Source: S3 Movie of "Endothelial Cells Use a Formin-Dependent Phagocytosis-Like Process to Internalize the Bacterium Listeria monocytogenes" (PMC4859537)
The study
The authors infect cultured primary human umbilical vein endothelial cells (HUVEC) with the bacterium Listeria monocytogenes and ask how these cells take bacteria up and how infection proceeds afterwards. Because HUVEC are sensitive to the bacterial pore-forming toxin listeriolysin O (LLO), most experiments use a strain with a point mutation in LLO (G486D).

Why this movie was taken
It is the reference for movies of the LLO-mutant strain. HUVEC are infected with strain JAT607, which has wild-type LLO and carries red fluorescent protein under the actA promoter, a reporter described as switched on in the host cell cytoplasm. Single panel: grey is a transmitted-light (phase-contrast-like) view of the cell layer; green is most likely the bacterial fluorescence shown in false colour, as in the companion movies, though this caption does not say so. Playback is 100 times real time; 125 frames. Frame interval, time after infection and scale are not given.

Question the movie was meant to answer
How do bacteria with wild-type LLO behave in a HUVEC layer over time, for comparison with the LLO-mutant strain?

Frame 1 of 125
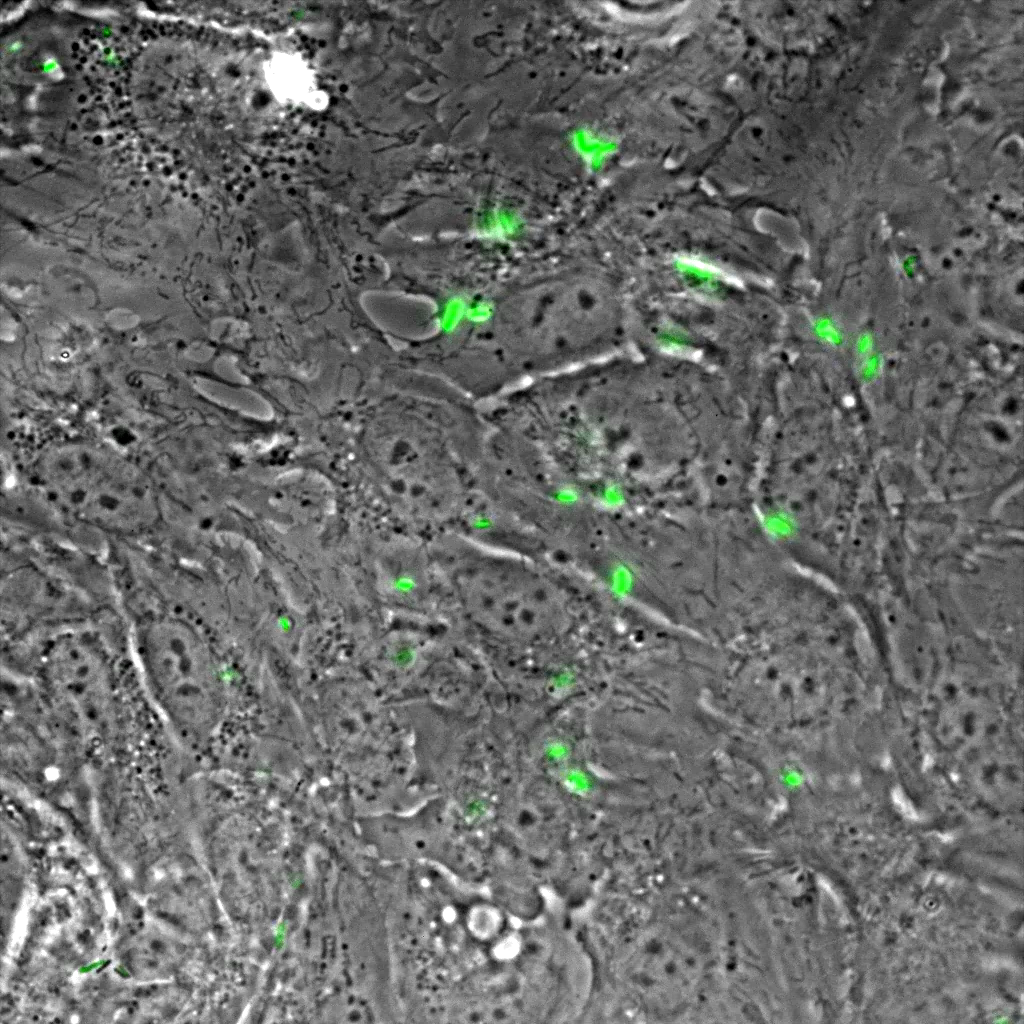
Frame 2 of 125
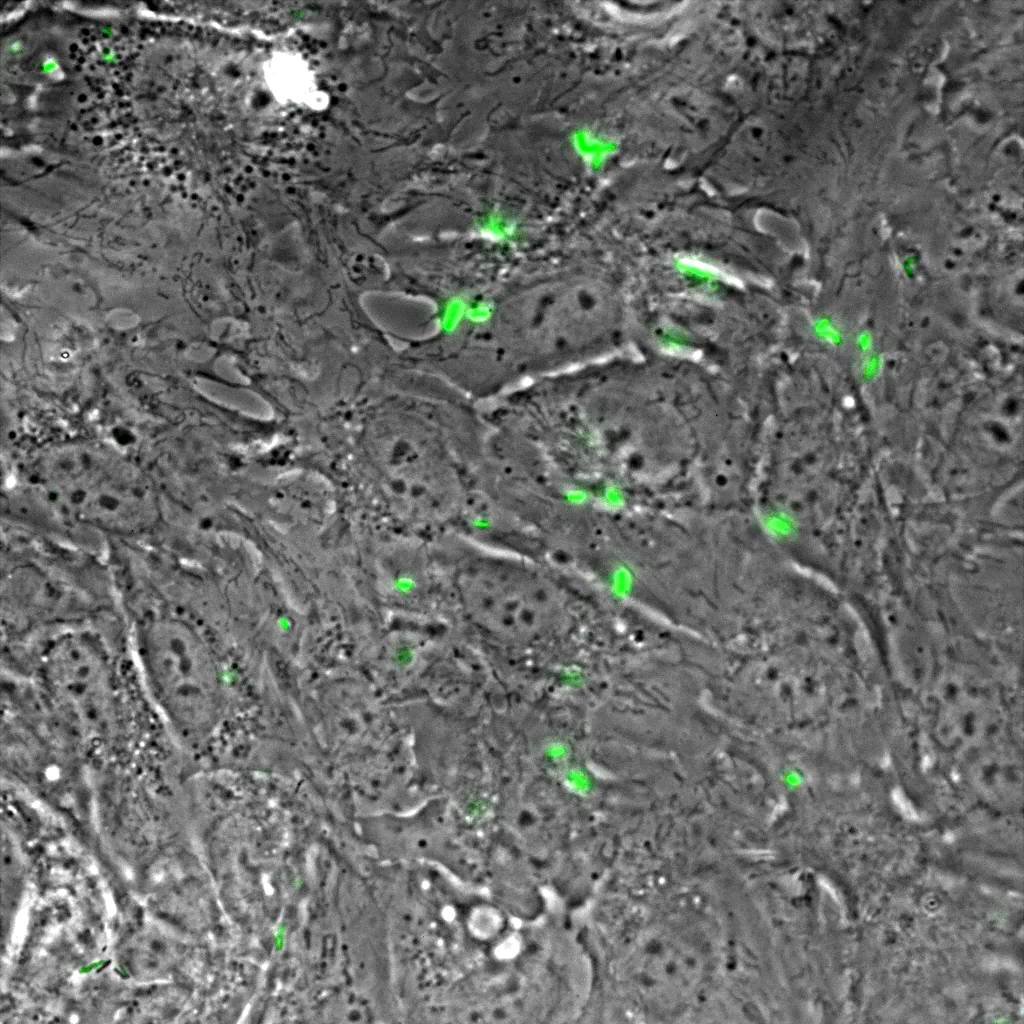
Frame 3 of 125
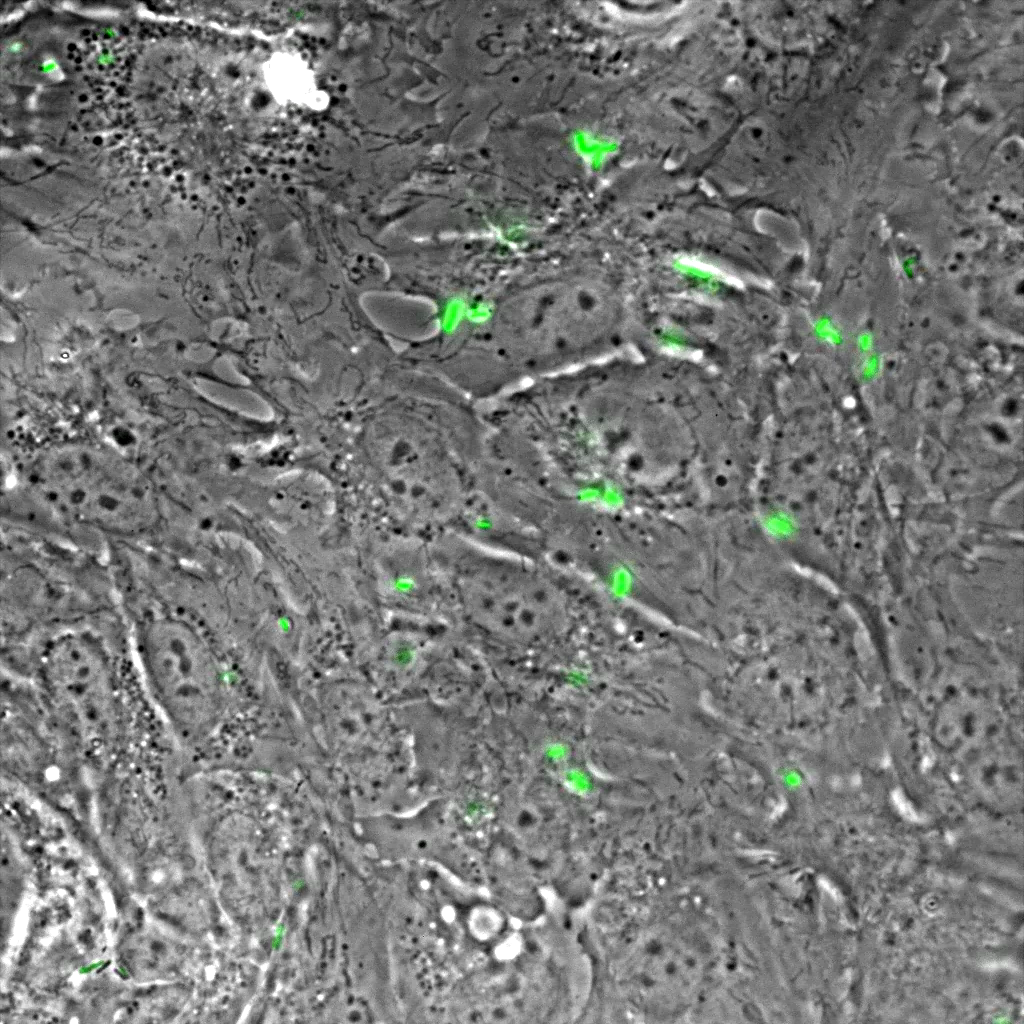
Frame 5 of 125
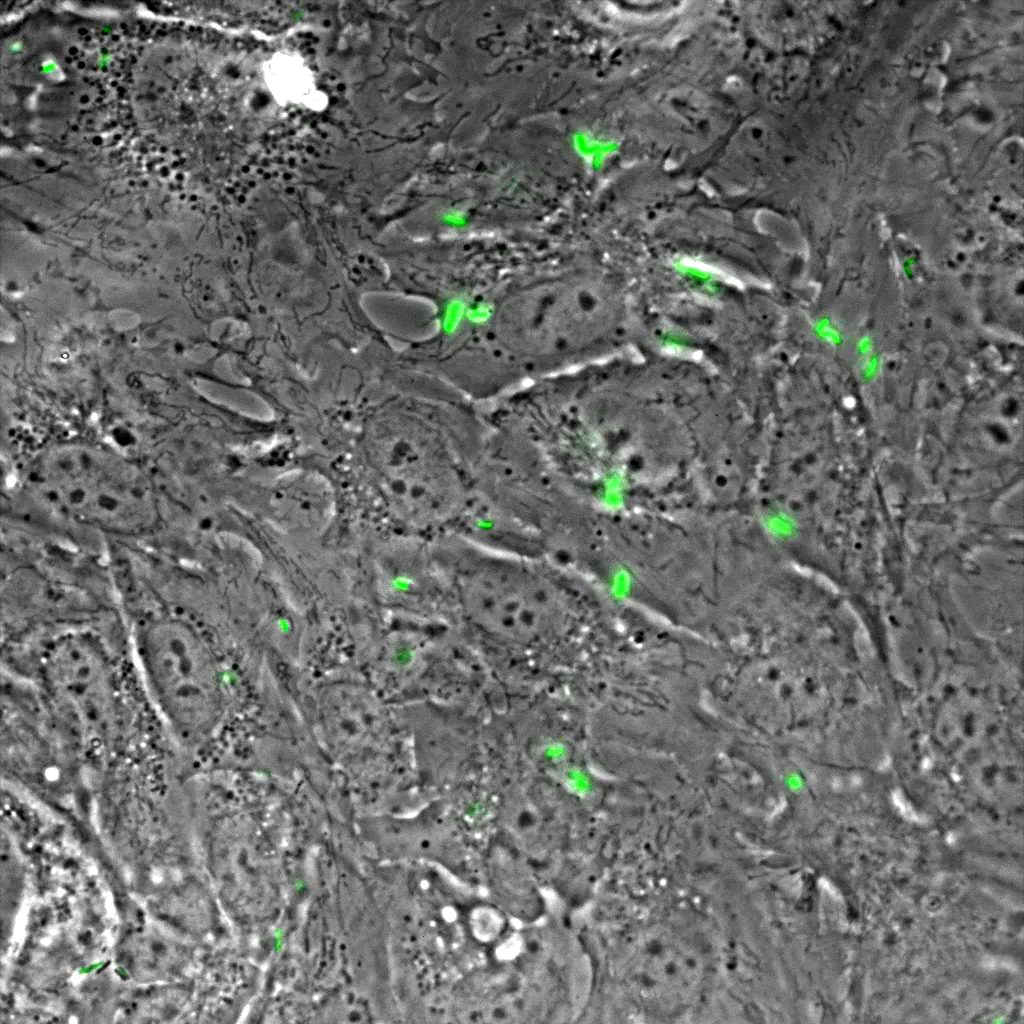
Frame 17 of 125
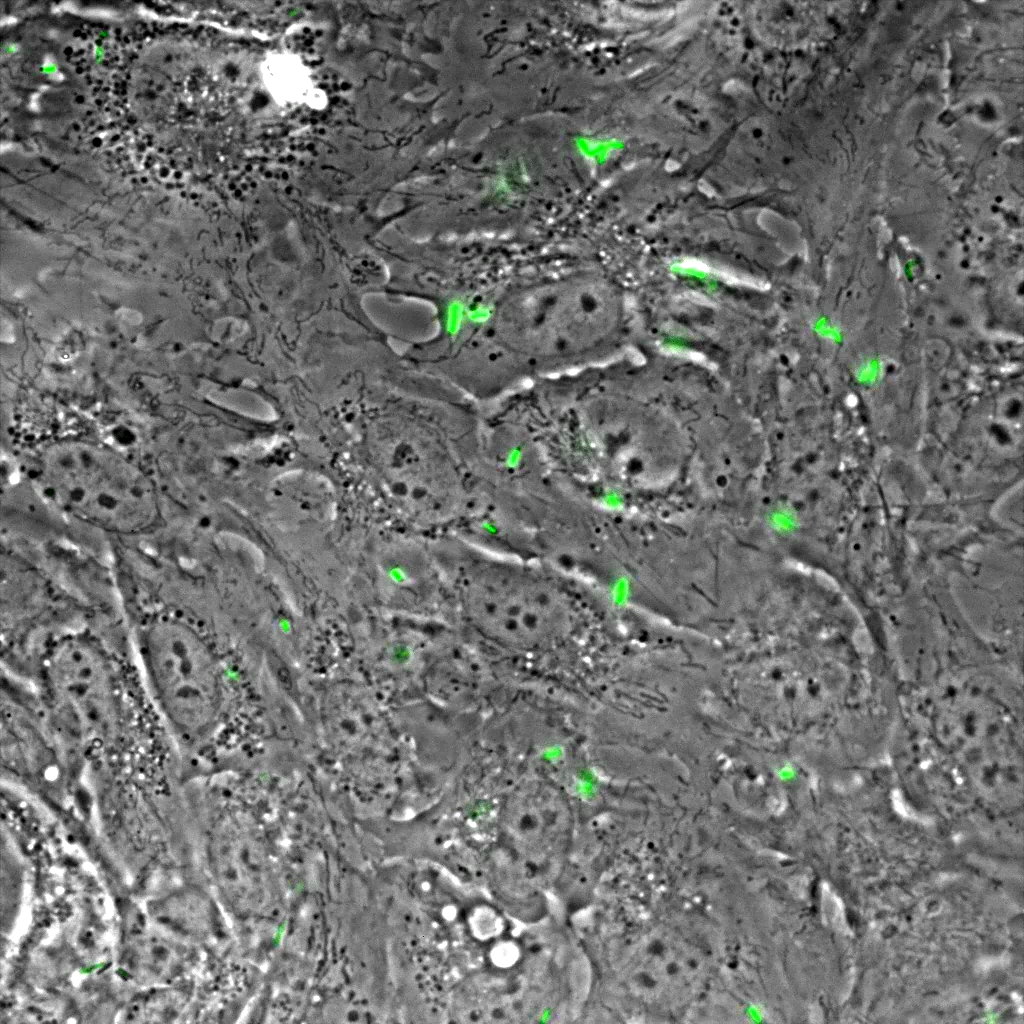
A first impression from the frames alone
Successive loops of one bacterium turn in the same sense and nearly retrace an orbit. Seen: the rod passes its stationary partner at about frame 4, swings round through the perinuclear granules, re-emerges on the far side by frame 15, turns back and passes the same partner again at about frame 29. A rod, probably the same one, then leaves the far side at frames 43-50, runs along the margin at 55-62 and turns back inward at 63-64. Both circuits turn in the same sense as viewed. The notes explain the looping but not its shared handedness or repetition. Inference: a persistent off-axis push from an asymmetric ActA or actin distribution would keep one curvature sense. A circular corridor between nucleus and margin could also guide the rod. Identity is uncertain in the gaps (about 33-43 and 51-55).

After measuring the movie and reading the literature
Listeria circles inside a cell, keeping its turn
One Listeria rod in this movie, and one in a companion movie, each circle in a single direction for more than one turn, but most rods do not, the loops shift from turn to turn, and the final "second circuit" here cannot be assigned to the same bacterium.

What cannot be tested comes first: these movies show no actin, ActA or depth, so the cause of the looping is open. The count is also small. One of 4 moving runs in S3 and 7 of 27 in S2 turn one way for 150 degrees or more; most rods do not loop.

Within that limit, the first half of the observation is right. The rod passes a stationary partner at frames 4-5, swings through the granules beside the nucleus, reappears on the far side and passes the partner again at 29-31, turning counter-clockwise in 22 steps to none in the track for frames 8-33. It fades over the nucleus for about four frames, and a glow then continues the expected course to frame 48. One rod is the simplest reading, but the gap is inferred.

The second half fails as written. The glow bends slightly the other way and vanishes by frame 53. At frame 55 a rod is suddenly present with a finished tail, although no frame is missing. Traced back along its tail, it would have been elsewhere while the first was still visible. It may be a second bacterium, or the first swinging back into focus. Its arc is counter-clockwise but cannot be credited to the same rod. Orbits are not retraced either: passes lie up to 40 pixels apart on loops of about 50 pixel radius.

S2 gives the cleaner case: one rod, visible in every frame from 40 to 70, turns clockwise through 647 degrees without a reversed step, over the nucleus. Turn signs persist in S2 beyond chance, with or without that rod (p = 0.0006 and 0.005), but in S3 the evidence is the one looper: 9 to 3 with it, p = 0.07, and 3 to 3 without it.

Is the sense a property of the rod? An off-centre push or bent tail would do it, and a ring strictly between nucleus and margin does not fit the S2 loop. Against this, the long clockwise S2 runs cluster around one cell, and two rods share nearly the same ring at frames 39-43. Local guidance therefore stays a serious rival. No shared handedness is shown: full loops go opposite ways in the two movies, but within S2 counter-clockwise runs reach only 189 degrees.

The idea is not new. The nearest paper I opened reviews helical movement explained by a persistent off-centre actin force; the original was not open to me. The source paper's passages, Fig 1, S2 Fig and S5 Fig do not analyse paths. This is a modest new example of known behaviour.

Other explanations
1. Guidance by the host cell: nucleus edge, cortex, organelles or a circular corridor (about 35%). For: co-located clockwise loops by at least two rods in S2; the S3 arc at frames 57-62 follows the lower margin. Against: S3 passes differ by up to 40 px; the S2 loop crosses over the nucleus; a counter-clockwise run of 189 deg starts at (668,548) beside that S2 region. A ring strictly between nucleus and margin fails for the S2 loop; other guidance does not.
2. Chance runs of random turning (about 10%). Against: 22-0 and 29-0 steps and the S2 sign test. For: S3 without its looper is 3 to 3, and smoothing makes steps dependent.
3. One handedness shared by all bacteria (about 5%). Against: the full S3 loop is counter-clockwise and the full S2 loops are clockwise. But within S2 no counter-clockwise run exceeds 189 deg, so opposite full loops within one movie were not seen, and a mirrored camera image between movies is not excluded.
4. The frame 55-64 rod is another bacterium entering focus (about 50%, a separate question). For: ready-made tail and incompatible position at 50-51. Against: brightness 25k is near what the first rod should have after bleaching, and radius 47 px is similar. Alternatively it is the same rod, its tail swinging back into focus about (520,485).
5. Drift, splice or repeated frames: rejected.

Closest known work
Nearest opened: PMC3486854 (Mesoscopic Model of Actin-Based Propulsion; passages read). Its introduction reviews non-zero path curvature of actin-propelled objects, including helical movement explained by a persistent actin-induced off-centre force (its ref. 23, Shenoy et al. 2007, on Listeria) and a zero-mean curved-path model (ref. 22). Same: curvature and the proposed off-centre push. Differs: beads and theory. Left as new: only a measured example of repeated same-sense loops in endothelial cells.
PMC1895934 (Shenoy, Tambe, Prasad, Theriot 2007): tried, not open; known here only through a check and, from memory, includes closed loops. Same senior author; probably the true nearest precedent.
PMC2699634 (ActA polarity and speed; searched inside): no looping passage found.
PMC3891563 (baculovirus comet tails; searched inside): simulates virus tracks in infected cells; different pathogen.
PMC3236663 and PMC404025: tried, not open.

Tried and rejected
My own first claim that other S2 rods "loop" counter-clockwise: withdrawn. Net turns of +296 and +274 in a check came from wandering or slow tracks; the longest counter-clockwise moving run is 189 deg. Smooth linking of frames 48 to 55: the tail's rear and the earlier glow do not meet on a counter-clockwise path. Missing frames as cause of the sudden tail: rejected. Brightness matching: compatible, not decisive. Two fast rods in the upper S3 cell change focus and cross too often to track, so their sense was not used. S3 tracks 2 and 4 of a check are reorienting near-stationary rods. A faint rod at frames 70-80 could be the traveller but would need a clockwise turn; unassigned.

